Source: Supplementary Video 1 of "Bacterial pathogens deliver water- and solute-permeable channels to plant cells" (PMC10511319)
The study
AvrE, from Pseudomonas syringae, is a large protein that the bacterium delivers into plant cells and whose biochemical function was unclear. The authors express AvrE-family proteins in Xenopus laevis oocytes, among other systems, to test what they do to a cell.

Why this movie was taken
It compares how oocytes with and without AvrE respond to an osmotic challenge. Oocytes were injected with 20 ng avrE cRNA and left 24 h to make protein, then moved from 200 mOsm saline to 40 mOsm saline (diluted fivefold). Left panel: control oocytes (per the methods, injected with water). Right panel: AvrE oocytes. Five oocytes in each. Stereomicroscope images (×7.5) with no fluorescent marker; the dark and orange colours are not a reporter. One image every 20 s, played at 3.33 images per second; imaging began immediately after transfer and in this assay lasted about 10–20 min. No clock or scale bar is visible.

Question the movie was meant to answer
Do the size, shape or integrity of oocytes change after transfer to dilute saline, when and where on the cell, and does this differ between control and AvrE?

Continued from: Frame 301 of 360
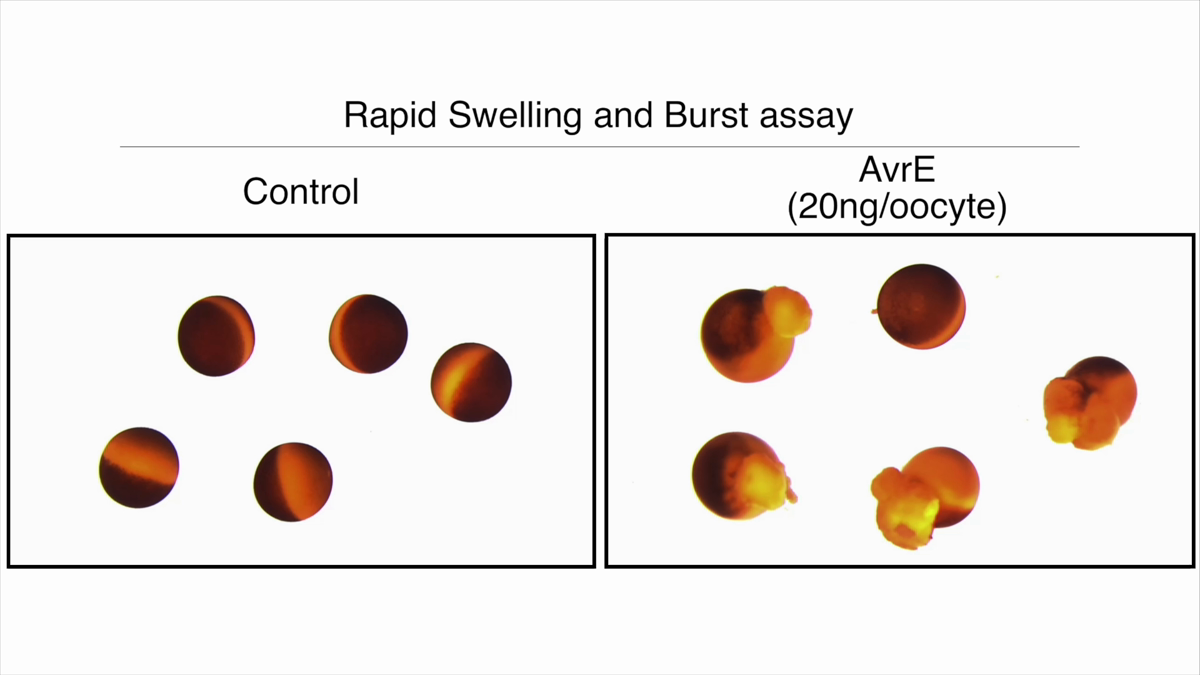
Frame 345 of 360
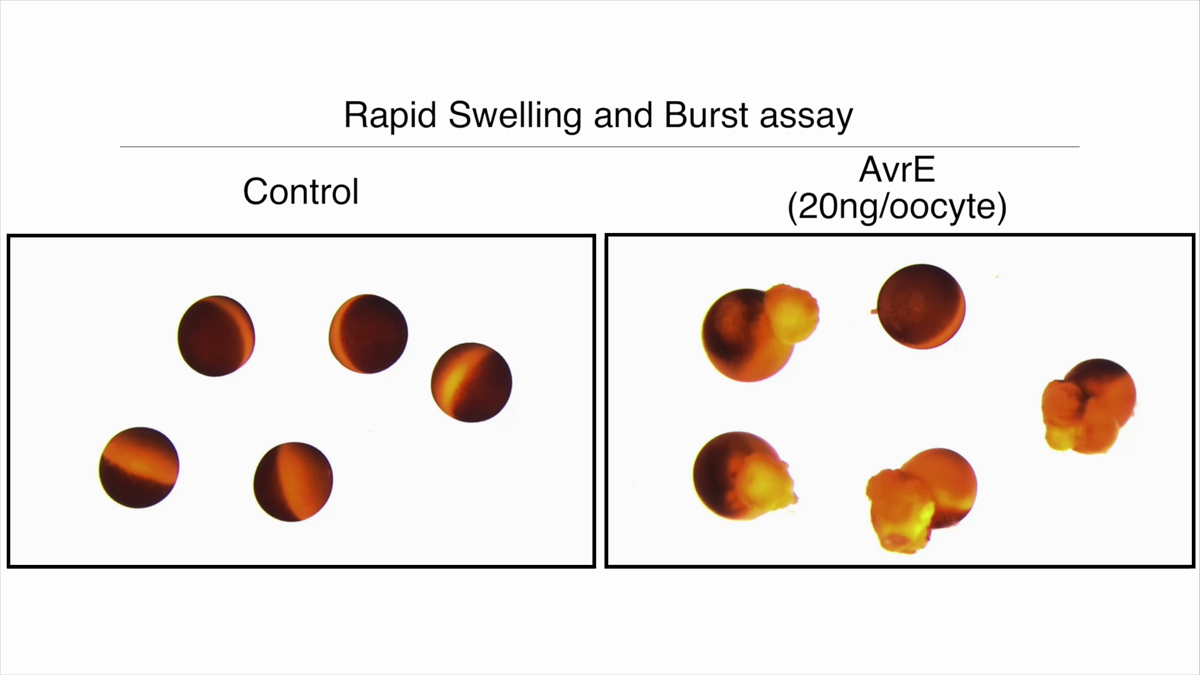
The AvrE oocytes are in a late, slow-leak phase: no cell bursts over two minutes, yet yolky cytoplasm keeps coming out. In the fifth oocyte the mass creeps at first while the body widens slightly, then enlarges abruptly at the end as the body narrows again. Its earlier slowing was therefore a pause: water entry probably rebuilt pressure until a thick yolk plug yielded.

In the oocyte with two outlets, the lump spreads over the cell's edge and largely merges with the old strand, and its body also widens again slightly. Both burst cells' masses creep outward, consistent with weak remaining recoil or water entering exposed yolk. In the first burst cell, pale streaks appear in the remaining pigmented cortex and a small projection forms at its edge, perhaps a new tear. The tiny nub is stalled.

All five controls are intact but have swollen slowly, to about 2–3% wider (roughly 6–9% more volume), so modest dilution-driven swelling is not enough to break them. The contrast in swelling rate fits AvrE raising water permeability, perhaps by forming a pore. But two AvrE cells burst after widening by only about 4.5%, so a weakened cortex or membrane could also contribute, and this movie cannot separate the two.

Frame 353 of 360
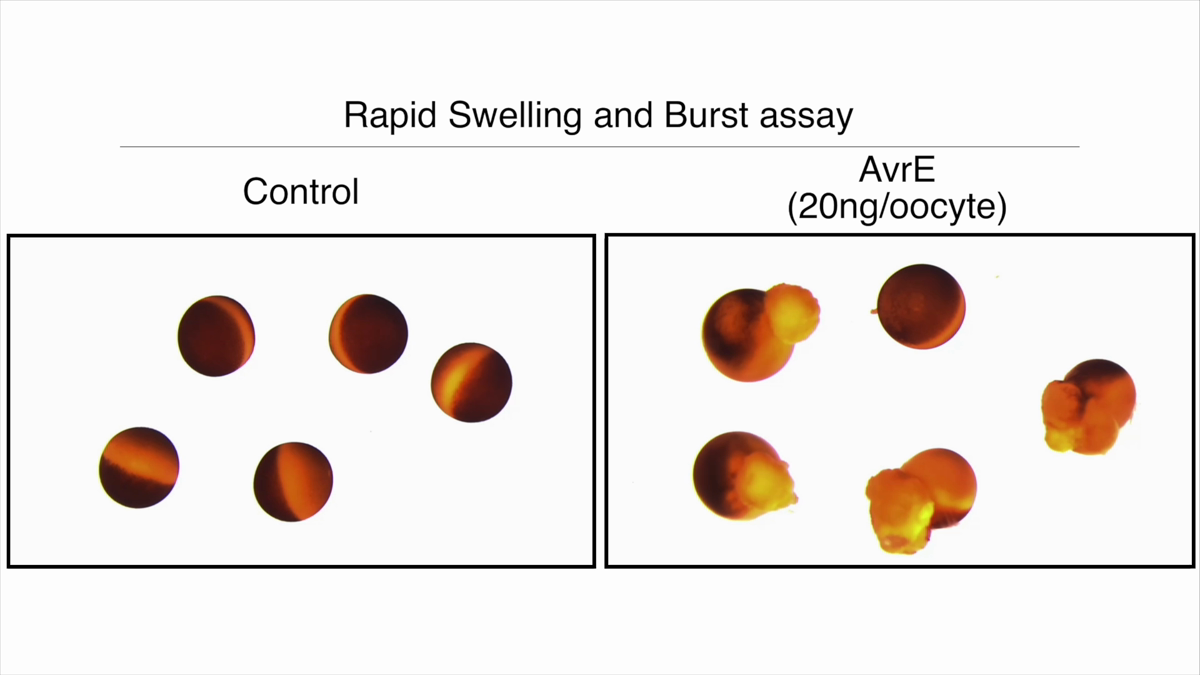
The AvrE oocytes change little over one further 20 s imaging step, so the remaining leakage is slow. The fifth oocyte's mass still creeps outward at its rim, so its recent surge has slowed without running on into a burst, and its body stays round. In the oocyte with two outlets, the merged yolky lump and the small bump beside it barely move, so that breach is nearly quiet for now, perhaps plugged by thick yolk.

Both burst cells' masses also edge outward slightly, as expected once envelope tension is largely spent or as water enters exposed yolk. The streaks in the first burst cell's pigmented cortex persist. The expelled yolk still holds together in the dilute saline. The nub remains the only visible damage on its otherwise whole cell, so not every AvrE oocyte fails catastrophically within the recording. That cell is now slightly narrower than at its peak, unlike the controls, so it may be losing water or solutes through its small hole. All five controls remain intact and show no visible change in this step.

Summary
The fivefold dilution draws water into every oocyte, but AvrE cells swell faster and only they fail. Times assume 20 s per image (a new image every eight frames; no clock). By 2 min (frame 49) AvrE oocytes are 1.5–2.5% wider and controls 0.2–0.4%. By 5.7 min (frame 137) AvrE cells are 2–6% wider, roughly 7–19% more volume if spherical, and controls about 1%. As the vitelline envelope resists stretch, pressure probably builds and yolky cytoplasm escapes through weak spots, as lumps and a curled strand. Two cells burst, at 6.0 min (frame 145) and 6.7 min (frame 161), each within one imaging step, and their bodies narrow by 6–7%. A third shows a breach from 6.7 min, yet swells to about 8% before its outflow enlarges. A fourth opens a second outlet near 10 min (frame 241). The fifth stops swelling early, when a tiny nub forms, and then narrows slightly. By 14.7 min (frame 353) the expelled yolk still holds together. Controls stay whole.

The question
Yes, size, shape and integrity all change in AvrE oocytes. In the first 2 min they widen about seven times faster than controls; later widening depends on leakage, stopping in cells that leak early and continuing to 7–8% in the two that hold longest. Four of five lose large masses of cytoplasm, all near the pigment border (frames 137, 145, 161, 257, 353); the other shows only a nub, away from the visible border. All five controls stay smooth and intact but swell steadily, ending 2.2–2.9% wider. The movie answers the descriptive question clearly, though with five cells per group. The mechanism is answered only partly: added water permeability fits the faster swelling, but a weakened cortex or membrane is not excluded.

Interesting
1. AvrE oocytes are about a tenth wider at frame 1. They may have gained water or salts during expression, through AvrE itself or an altered membrane. In the companion movie of the related effector DspE, its oocytes also start about a tenth wider than controls, which makes chance less likely. Fairly sure of the size difference, unsure of the cause. Test: measure the same cells before injection, through expression and before transfer, in salines of different ion content.

2. Most breaches arise near the pigment border, where three cells were already mottled. For DspE, the authors' caption says cells burst mainly through the injection site, where the outer matrix is weaker; the same may hold here, but the injection sites are not marked. Control cells were injected too, so a wound alone is not enough. Test: inject at marked animal or vegetal sites, and image tagged AvrE and cortical actin.

3. Two AvrE cells burst after widening by about 4.5%, whereas controls in the DspE movie widen by 4.4–5.7% without leaking. AvrE cells started larger, so they may already have been stretched; or AvrE might weaken the cell surface besides admitting water. This is speculative, and batches may differ. Test: compare with aquaporin-expressing oocytes at matched swelling, keep AvrE cells in 200 mOsm saline, and measure stiffness by micropipette aspiration.

